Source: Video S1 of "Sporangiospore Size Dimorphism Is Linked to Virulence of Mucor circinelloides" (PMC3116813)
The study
The authors compare asexual spores (sporangiospores) of different size from isolates of this filamentous fungus, an opportunistic human pathogen, looking at their growth, their encounter with cultured macrophages and their virulence in wax moth larvae and diabetic mice.

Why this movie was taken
It follows spores of a strain classed as a large-spore producer; a companion movie follows a small-spore strain. The strain is taken to be R7B, a (−) mating type, leucine-requiring (leuA) mutant of CBS277.49, f. lusitanicus. Spores were put in a 6-well plate layered with YPD, a rich medium, without host cells, and imaged straight away on an inverted Zeiss Axio Observer with a CCD camera. The movie is a single greyscale panel; no dye or fluorescent marker is described for it. The methods give one image every 30 s, but no clock or scale bar is visible in the first and last frames, and the real time per movie frame is not confirmed. The temperature is not stated.

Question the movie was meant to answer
How do the size and shape of these spores change over time on rich medium, and when does each change happen?

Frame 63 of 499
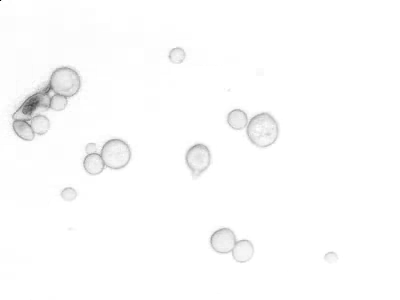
These cells are asexual sporangiospores of *Mucor circinelloides*, each a walled package of cytoplasm, reserves and nuclei, often several in large spores. In Mucor generally, nutrients and water break dormancy. The spore first swells isotropically, adding chitin- and chitosan-rich wall all around while turgor stretches it. Secretion then focuses on one site, and a germ tube emerges and extends into a largely aseptate, multinucleate hypha. Rich medium supplies the trigger, including the leucine this mutant cannot make, and there are no host cells to interfere.

Swelling is already under way. Since the start of the movie, the trio's largest spore, the largest spore of the right-hand pair and the larger one of the lowest pair have each widened by roughly a fifth while staying nearly round. Yet their diameters still differ more than twofold, as they did at the start, so much of the spread is inherited.

The spores also gather before any of them has a long tube: the largest right-hand spore slides against its small partner, and a group with a large spore and a dense, angular body drifts onto an elongated spore and its round neighbour to make the largest clump. Flow plus sticky walls is the likely cause. One mid-sized spore drifts to the centre already carrying a short, tapered projection, possibly an early germ tube, though attached material could look the same. Several large cells have grainy interiors, perhaps vacuoles or reserves. The dense body may be a damaged cell or sporangial remnant.

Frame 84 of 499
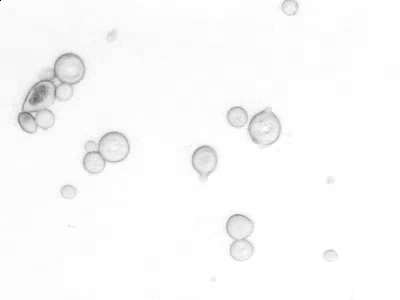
Growth is becoming polarized in some of the larger spores. The largest spore of the right-hand pair, only slightly pointed at first, pushes out a short, blunt bump from about mid-interval, with a fainter bulge almost opposite. Probably vesicles are delivering wall material and wall-loosening enzymes to these sites, so turgor bulges the wall only there. In other Mucorales, large spores can form more than one germ tube. A larger cell in the lowest pair also develops a low point on one flank; the pair then swings abruptly upright, turning that point outward, so the point moved with the cell rather than forming at a new site.

The central spore's projection moves with the cell and now ends in a rounded knob, which supports an early germ tube over loose debris, although it has barely lengthened. Most other round spores have enlarged by only a few percent, and the smallest show no clear growth.

An isolated small spore near the top lifts away and drifts to the field edge, so flow moves loosely held cells. The dense body in the clump now looks like dark contents inside a smooth, teardrop-shaped wall, so "angular" remnant was probably wrong; rolling or swelling could explain its broadening.

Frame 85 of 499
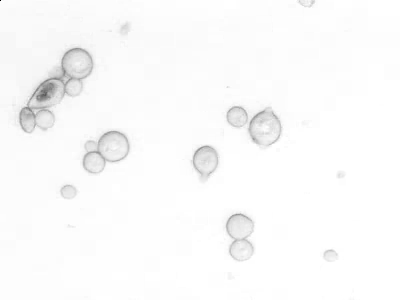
No growth is resolved over this single step; the change is mechanical. The medium carries the clump, the spore at the field edge and the loose specks the same way, so flow or a disturbance of the well is more likely than cell activity. The clump swings as a connected unit around its lowest round spore, which stays put, suggesting that its members stick to one another and that this spore is held to the plate. Most other spores barely move, including two small isolated ones, so adhesion, not just weight, probably holds them.

As the clump turns, the teardrop-shaped body and the elongated spore both look narrower. A walled cell is unlikely to lose that much width in one step, so they have probably rolled, which favours rolling over swelling for the teardrop's earlier broadening.

The large spore's bump and the central spore's knobbed projection persist without measurable extension. Too little time has passed to conclude that growth has stalled.

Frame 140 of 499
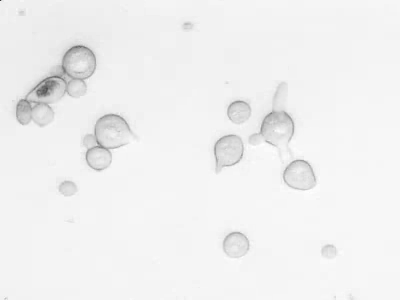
The largest spore of the right-hand pair has switched from swelling to hyphal growth. Its bump lengthens into a germ tube nearly as long as the body, fastest mid-interval, and the faint bulge opposite becomes a second, confirming multiple germ tubes. A knob that appears on its flank and enlarges in place is probably a third outgrowth. The body barely widens, consistent with secretion and wall building being redirected to tips, though membrane traffic is not visible here.

The large spore of the neighbouring trio follows, pointing on its free side past mid-interval, then extending a short tapered tube. The central spore's projection lengthens little, although its body widens by over a tenth. Several tubeless spores widen roughly 5–15%, so smaller cells are still swelling.

The bulged spore of the lowest pair rolls, leaves its partner and drifts beside the second tube; the central spore also shifts. These walled cells cannot swim, so flow has probably overcome weak adhesion.

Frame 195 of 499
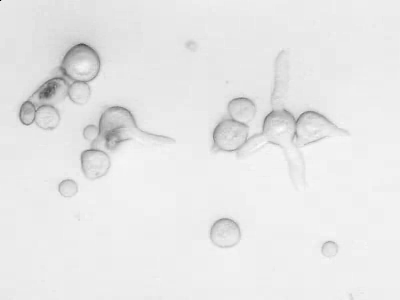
Hyphal growth is now under way in several large spores, while smaller ones keep swelling. The earliest germinator runs three tips at once: the upper tube roughly doubles at a fairly steady pace, the lower one more than doubles, and the knob lengthens into a tube, confirming a third outgrowth. Its body widens hardly at all, so net expansion is nearly confined to the tips, probably fed by cytoplasm and water uptake.

The third tube meets the central spore and continues beneath it, while that spore shifts against its small neighbour. The central spore widens without its projection lengthening, so that site may be stalled, or not a germ tube after all. The drifted spore settles against the three-tubed body, then sharpens its low point into a tapered tube.

The trio's large spore extends its tube and bulges toward its lower partner; the darkening there may be a second tube growing out of focus. The partner itself turns angular. The clump's largest spore widens by about a tenth and only now forms a point, so size alone does not set timing. The central spore's small neighbour and both small isolated spores each gain roughly 13–18% in width and carry no tube, so isotropic growth continues in the smaller cells. The dark-filled body stays inert.

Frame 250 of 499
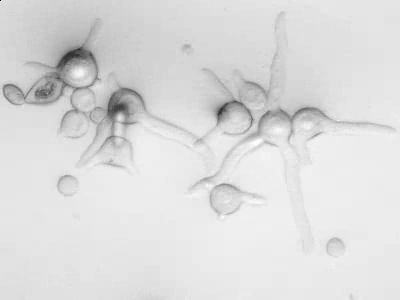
Germination has spread to most of the large and mid-sized spores, and tip growth now dominates. The clump's largest spore drives out its apical tube before mid-interval, then a second from its flank. The central spore, its small neighbour, the lone round spore and the clump's lowest round spore also begin to germinate, so mid-sized cells start alongside the largest. The central spore lengthens a tube from the side of its old projection, so that site was probably a slow germ tube; an abrupt roll near mid-interval prevents certainty, and the dark cap beside it may be another outgrowth out of focus. The longer tube above it more likely belongs to the small neighbour, which also points at its tip.

The trio's large spore now has four outgrowths. The dark patch resolves into a tube reaching its lower partner, probably rising out of the focal plane, and the partner's corners stretch into tubes. The first germinator's lower tube more than doubles, outpacing the upper, while its body stays unchanged, so tips of one cell probably share supply unequally.

The lone spore jumps toward the first germinator's third tube before that tube reaches it, and late on the elongated spore swings outward in the clump, so flow still moves weakly held cells. The smallest isolated spores swell by roughly a tenth but remain round. Perhaps they have not reached a threshold of reserves or growth. The dark-filled body stays inert, consistent with a dead cell.

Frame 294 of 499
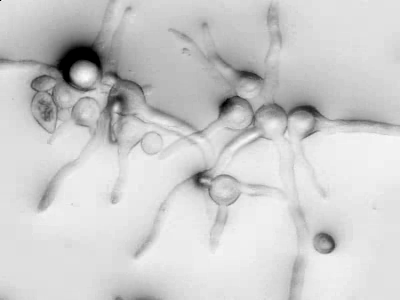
The germlings are becoming a small mycelium: tips keep exporting growth from bodies that hardly enlarge. Hyphae of the first germinator, the drifted spore and the clump's largest spore now run out of view, so their full lengths can no longer be followed. The lone germling's lower bump lengthens steadily into a tube, and the small upper neighbour and the trio's partner extend theirs. Tubes cross without clear fusion.

The partner slides off the trio's vertical tube before mid-interval, so that contact was overlap or loose adhesion, not a join. Its departure shows that the long tube running down past it belongs to the trio's large spore, which extends it steadily and later shows a small projection on its upper flank, probably a fifth outgrowth. Around then, the clump folds against the trio, the dark-filled body swings inward, and an ungerminated round spore drifts to the trio and settles. Flow could move these bodies, perhaps aided by pushing hyphae. The deepening shadow on the clump's largest spore probably reflects lifting or tilting out of focus, not pigment.

The drifted round spore and the small isolated one remain tubeless; germination is still asynchronous despite shared medium.

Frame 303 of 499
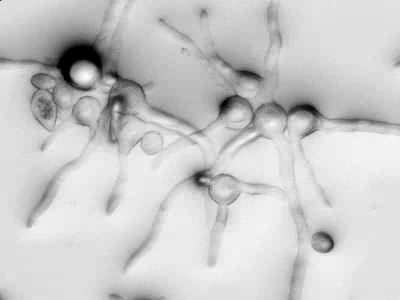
The germlings continue steady apical extension, with no new germ tube clearly emerging. Nearly every tip that remains in view advances by about one to two tube widths, without an obvious burst or pause, while the spore bodies keep their width. The long lower hypha of the trio's large spore makes the point best: its older bends stay in place as the tip moves on, so new length is added near the apex rather than by stretching along the tube. In other fungi, secretory vesicles gather beneath the apex as a spheroid or crescent (PMC12704382) and deliver wall material; something similar is probably happening here, though it is not resolved.

That long hypha gains clearly more than the partner's shorter tube beside it, while both tubes of the small upper germling gain similar lengths. Supply to the tips is probably uneven among germlings. A dark tip entering from the right edge is probably a hypha from outside the field.

The drifted round spore and the small isolated spore show neither measurable swelling nor a tube, so shared medium alone still does not synchronize germination.

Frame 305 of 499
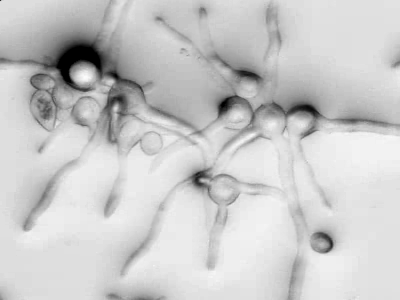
The germlings keep extending at their tips, with no new germ tube and no measurable widening of the spore bodies. Most visible apices advance only about a quarter to half a tube width, after discounting a slight leftward shift shared by the whole field. Scaled to this much shorter interval, that matches the previous pace, so growth looks continuous rather than pulsed. This would fit a sustained balance in which turgor stretches a soft apex while secretion supplies new wall, though neither process is resolved here.

The long lower hypha of the trio's large spore again gains more than its shorter neighbour, which supports unequal growth among germlings. The short projection on that spore's upper flank does not measurably lengthen. It could be a slow or stalled outgrowth, or part of a tube lying out of focus.

The two tubeless round spores and the dark-filled body are unchanged, but this step is too brief to tell slow swelling from dormancy.

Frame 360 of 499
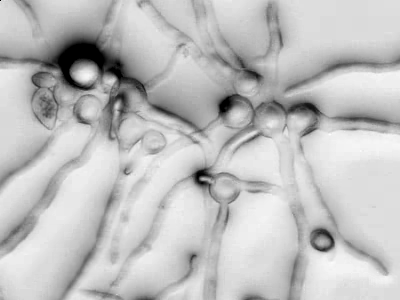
The last isolated round spores now germinate while the older germlings interweave into a young mycelium. The drifted round spore first sharpens at its lower edge, bulges there before mid-interval, then extends a broad, faint tube; the hooked tip that comes into focus ahead of it near the end is most likely that tube's apex. The small isolated spore swells to a width close to that of the drifted one, then late in the interval pushes a faint bump from its lower flank. Both had to swell well beyond their starting size first, which would fit a threshold that small spores reach late. The first germinator's neighbour sends its lower tube past the isolated spore shortly before and veers outward; whether contact helps trigger germination is a guess.

The hypha guessed earlier from a tip at the right edge is confirmed, and it advances steadily to beside the three-tubed germinator's group. Others enter from above and below, one running down along the small upper germling's tube. Three lower tubes of the merged clump and trio leave the field.

The flank projection of the trio's large spore lengthens mainly after mid-interval and reaches the upper germling's hypha, so it was a slow or resting outgrowth. Crossing or contact cannot be told from fusion. A side spur appears late on the first germinator's upper tube, probably a lateral branch, which would mean a new secretion site established behind the apex.

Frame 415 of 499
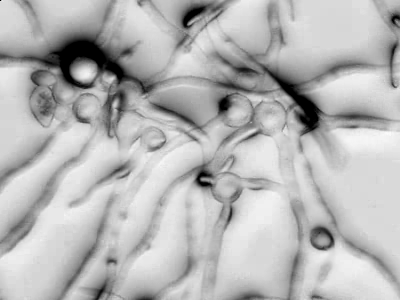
The mycelium is densifying because old and newly appearing tips keep extending, while the spore bodies hold their width. The two late germinators join in. The small isolated spore's flank bump lengthens into a tube that stays faint near its base but can be followed from the spore's lower side to a moving tip, so delayed germination is the best reading; the faintness suggests that it grows out of focus. The hooked tip of the drifted round spore's tube becomes a vigorous hypha, so late starters can still extend quickly.

The right-entering hypha grows steadily past the first germinator and small upper germling to the trio's large spore. The hypha along the upper germling reaches the drifted spore beside the first germinator by mid-interval, then reappears beyond it as a blurred tip, so it probably climbs over that body; the dark band there fits overlap and defocus, not pigment.

The trio's flank tube crosses the upper germling's hypha and grows on, favouring crossing over fusion. A tip rises from below. Further short tips appear near the clump and, only at the end, above the lone germling, perhaps branches. The first germinator's spur barely extends, weakening my branch reading.

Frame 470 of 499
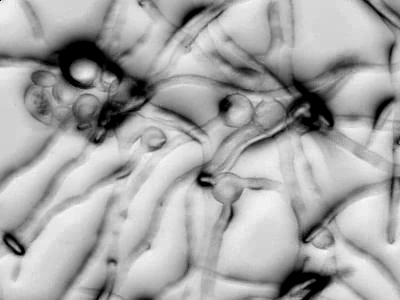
The young mycelium is now filling space in depth as well as in the plane, with several hyphae following the same routes while the germinated spore bodies hold their width. The short tip above the lone germling becomes a vigorous hypha that runs along the first germinator's third tube, crosses that germinator's body by mid-interval and enters the dark tangle at the drifted spore. The blurred tip beyond that tangle fades early, probably leaving the focal plane. A sharp tube then emerges beside it and extends steadily to the field edge; shared surfaces may guide these tips.

A hypha entering from the right reaches the small isolated spore late and slides across its upper edge. The spore stays in place and its rim stays visible, though paler, as the hypha passes; a change of focus or optical overlap explains that better than displacement. Its own tube still leaves the lower flank, and part of its edge sharpens late. In the clump, new tips emerge among the spores, and the dark-filled body then shifts outward and looks broader, probably shoved and rolled rather than revived.

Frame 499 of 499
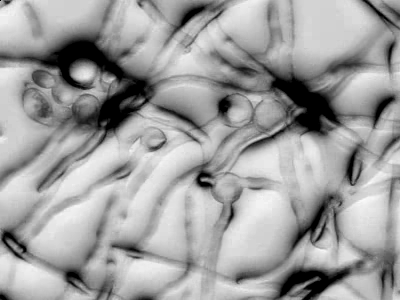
The mycelium keeps adding length at many apices while germinated bodies stay the same width, so tip growth still dominates at the end of the movie. The tip below the clump advances steadily. The right-entering hypha passes the small isolated spore and curves onward, and another runs leftward across the lower hyphae. Two neighbouring tips advance together beside the tangle until one blurs, probably leaving focus, and a new dark tip appears there late.

A small ring appears over the isolated spore before mid-interval. Its base stays put while the far end lengthens upward, crossing the right-entering hypha. Because that spore has already germinated from its lower flank, the ring could be a second tube rising from its upper surface. A hypha climbing from another plane is equally possible: the ring at the lower left lengthens similarly with no spore there. No junction is resolved.

The dark-filled body still bears no clear tube. Across the movie, swelling gave way to polarized, often multiple germ tubes at different times in different spores, the smallest isolated ones among the last.

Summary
Each spore is a walled package that, once fed, first expands all around, then restricts growth to one or more sites, where turgor and local wall delivery (inferred, not visible) drive germ tubes. Times are in frames; at an unconfirmed 30 s per frame, frame 499 would be about 4 h.

Between frames 1 and 63 several large spores widen by roughly a fifth while round. At frame 63 spores differ more than twofold in diameter, and one bears a projection that later probably becomes a germ tube. By frame 84 the largest right-hand spore bulges; by 140 it has two tubes and a third starting. Most large and mid-sized spores have germinated by 250. From 294 germinated bodies stay nearly constant while tips extend and hyphae leave or enter the field. The two small isolated spores germinate last, at about 316–350. By 499 the hyphae form a layered mycelium, crossing without demonstrable fusion. Flow, and later probably hyphal pushing, moves weakly attached spores. The dark-filled body never clearly germinates.

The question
The movie answers it partly. The sequence is clear: spores swell while round (about a fifth in width over frames 1–63 for large ones, a further 5–15% by 140 for many tubeless ones), become pear-shaped as a site bulges (from about frame 72 in the first well-followed cell), grow one to about five tubes, then become hyphae attached to nearly unchanged bodies (294–499). Timing varies widely: early germinators start by frames 63–84, others between 195 and 250, and small isolated ones at 316–350. Large spores tend to lead, but the clump's largest is late.

Real-time onset is uncertain because the frame interval is unconfirmed. One spore drifted in with a projection already formed, so its start was not seen. Crowding and defocus hide late events. In the companion movie of a small-spore strain, spores stay round while widening at least twofold and first show tubes near frame 430–440 of 570, far later in frame number; equal scale and interval are not confirmed.

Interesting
Small spores may need to reach a permissive size. The spore that drifts to the trio widens by about 45% between frames 63 and 245, staying round, and points only at about 316; the small isolated one also widens by more than half before its bump near 348. Both reach about 22 pixels across, near the width at which the central spore already bore its projection. My confidence is moderate, since focus affects outlines. The clump's largest spore argues against size alone. Tracking many separated spores by volume, with nuclear staining, would test this.

One body can sustain several tips. The first germinator makes three tubes and the trio's large spore four outgrowths, probably five, with unequal elongation. Multiplicity is certain; a link to volume, nuclei or reserves is a guess. Counting tubes against volume and nuclei, with a vesicle marker, would test it.

Spores gather: the largest right-hand spore meets its partner by frame 15 and the clump assembles by 63, before long tubes exist, and cells separated at 140 lie close together by 294. Flow plus adhesion therefore explains the early gathering best; later, hyphal pulling or pushing could add to it. Aggregation could affect how macrophages meet them. My confidence in the later cause is low. Still medium, inert beads and non-adhesive surfaces would separate these explanations.

